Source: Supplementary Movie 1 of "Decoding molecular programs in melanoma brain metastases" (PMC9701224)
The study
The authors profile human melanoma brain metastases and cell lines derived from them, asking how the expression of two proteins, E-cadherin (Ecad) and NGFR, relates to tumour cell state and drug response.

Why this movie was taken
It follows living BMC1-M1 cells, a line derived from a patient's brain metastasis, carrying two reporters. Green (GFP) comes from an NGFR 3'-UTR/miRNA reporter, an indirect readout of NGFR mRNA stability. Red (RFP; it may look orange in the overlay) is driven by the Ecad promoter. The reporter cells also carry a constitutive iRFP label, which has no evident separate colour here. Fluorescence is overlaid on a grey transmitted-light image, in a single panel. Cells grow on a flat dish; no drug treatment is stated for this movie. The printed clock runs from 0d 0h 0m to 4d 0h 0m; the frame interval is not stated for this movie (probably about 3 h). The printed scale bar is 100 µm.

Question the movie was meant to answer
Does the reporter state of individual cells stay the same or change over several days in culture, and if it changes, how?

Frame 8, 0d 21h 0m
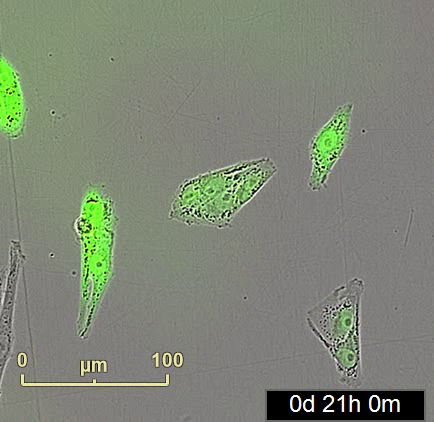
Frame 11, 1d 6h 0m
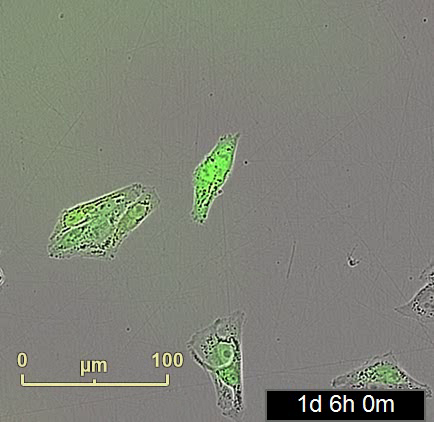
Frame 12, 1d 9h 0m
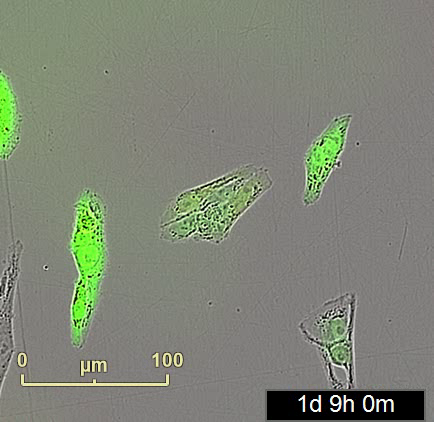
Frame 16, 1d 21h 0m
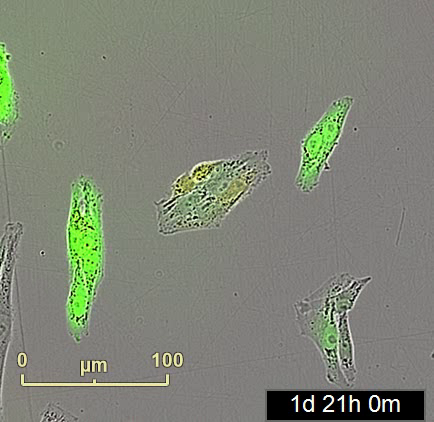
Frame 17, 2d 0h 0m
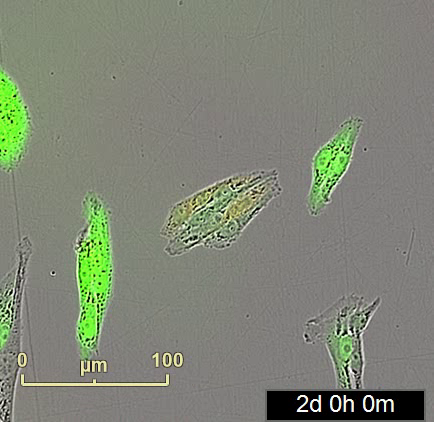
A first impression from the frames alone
NGFR 3'-UTR reporter falls across a whole colony, while Ecad promoter output rises in only one lineage subset. Seen: in the central group every cell becomes pale in GFP, but only two cells (later four) gain RFP; their touching neighbours stay GFP-low and RFP-negative to the end. Spindle cells in the same dish all stay bright and the upper right cells all keep similar GFP. GFP level therefore looks like a colony property and RFP a cell property. Inference: relief or return of microRNA repression may be inherited from, or shared by, the colony, while Ecad activation is a second, rarer step. The pale cells would then be a persistent GFP-low/RFP-negative state and not just a brief intermediate. Thinning explains the paling only up to about 0d 21h; dilution by unseen divisions could explain more.

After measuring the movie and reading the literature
Green fades groupwide once; elsewhere groups are mixed
In one clump of melanoma cells every cell loses its green signal while only two cells (four after dividing) turn red, but 3 of 5 measured clumps hold bright and dim green cells side by side, so green level is at most partly shared within a clump.

The tests that would decide the cause cannot be run here: there is no iRFP channel, no control 3'-UTR line, and only a display overlay. What follows concerns what is seen.

In the central group of BMC1-M1 cells the reader's description holds. All of it begins green and all of it ends dim. Two cells are red by frame 12; each divides once, at frames 16 and 22, and no other cell becomes red. At the last frame four of four red cells and three of three measured red-negative neighbours have similarly low green. Summed green is steady to 0d 18h while the group spreads, so the early paling is dilution; it then falls from about 200 to 78 units by frame 26, so output also dropped. Bleaching is unlikely because the spindle and upper-right groups brighten in the same frames.

The general rule, green set by colony and red by cell, is only partly supported. Three of five measurable groups are mosaic: the lower group (67 beside 9.5 and 16) and two Movie 2 groups (120 beside 35 and 25; 57 beside 0.8). One of these appears to grow from a single rounded cell. Yet groups do differ: over 19 nuclei, 66% of the variation lies between groups (ICC 0.61, p = 0.006). Removing the central group, where the idea arose, leaves ICC 0.33 and p = 0.145 on 12 nuclei. So there is perhaps a partial resemblance among neighbours, as expected of relatives, but not a colony-wide setting.

I also looked for a time order inside the central group. Pooled areas suggested that red cells keep green longer, but matched nuclear spots overlap by frames 17-18, so I do not claim it. Movie 2's one red group begins without visible green, so loss of green need not be watched before red appears.

The most likely account is reporter state inherited for a few divisions and sometimes lost, with long-lived GFP diluting as cells grow. MicroRNA repression is possible but cannot be told from silencing of the CMV promoter that drives this GFP.

The paper prints this group at day 0 and day 4 and says red cells arise rarely from green or double-negative cells. An earlier paper with the same green reporter found four interconverting states, including double-negative, and melanoma lineage tracing shows states that persist and then switch. What remains new is one colony whose red-negative cells also fade and stay low: a new instance of known plasticity, of low interest until many clones are tracked with iRFP and a mutated UTR.

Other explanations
1) Colony-wide, inherited or shared return of microRNA repression. Untested first: no control-UTR line or iRFP. For: central nuclei all end at g 9-17, upper-right nuclei all at 72-115, group component p = 0.006. Against: 3 of 5 groups mosaic. About 10%.
2) Silencing of the CMV promoter/provirus, or cells with different integrations within a group. For: GFP is CMV-driven; silencing of lentiviral CMV-GFP is published in blood progenitors (PMC4417590, abstract only). Nothing in the movie tests it. About 14%.
3) Dilution and spreading alone. For: explains the first 18 h. Against: summed display GFP then falls 2.4-fold to f26 (display is nonlinear). About 5%.
4) Bleaching, focus, display scaling. Against: spindle and upper-right totals rise in the same frames. About 1%.
5) RFP bleed-through or cell thickness producing the apparent later GFP loss in red areas: bleed-through coefficients 0.20-0.32 do not remove it, but matched nuclear spots largely do by f17-f18, so thickness or region choice is the likely source of that side-observation.

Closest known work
Nearest: PMC9701224 (opened, source): same event, double-negative origin of RFP+ cells also stated. Left as new: the RFP-negative neighbours fade too and stay double-low to day 4, in 1 group.
PMC8835814 (opened): same CMV-GFP-NGFR 3'-UTR reporter with an NGFR-promoter RFP in A375; four states including double-negative, interconverting after sorting. Differs: no Ecad reporter, sorted populations rather than tracked colonies.
PMC10628298 (opened by keyword): barcoded lineages in untreated melanoma keep an expression state over divisions, with loss in some giving mixed lineages. Same principle as uniform and mosaic groups here; transcriptomes, no reporter movie.
PMC9942930 (abstract only): colony-based inference of transient heritability, the design this claim needs.
PMC4417590 (abstract only): CMV-GFP lentiviral silencing in haematopoietic progenitors.

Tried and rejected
Tracking of the spindle group in a check was wrong (locked onto label/scale bar) and the central mask merged with upper right after f26; those values are discarded. Raw G-B totals from a check were replaced by unmixed totals for the central group. An earlier draft said red cells fade later than neighbours; that came from pooled areas and is withdrawn because nuclear spots overlap. The first spot readings at f8-f13 also went both ways (for example f9: 78, 40 in red-fated v 73, 59). An earlier draft also called the colony idea simply unsupported; the variance test shows a partial group component. Cell number and founder kinship in the packed central group could not be resolved.

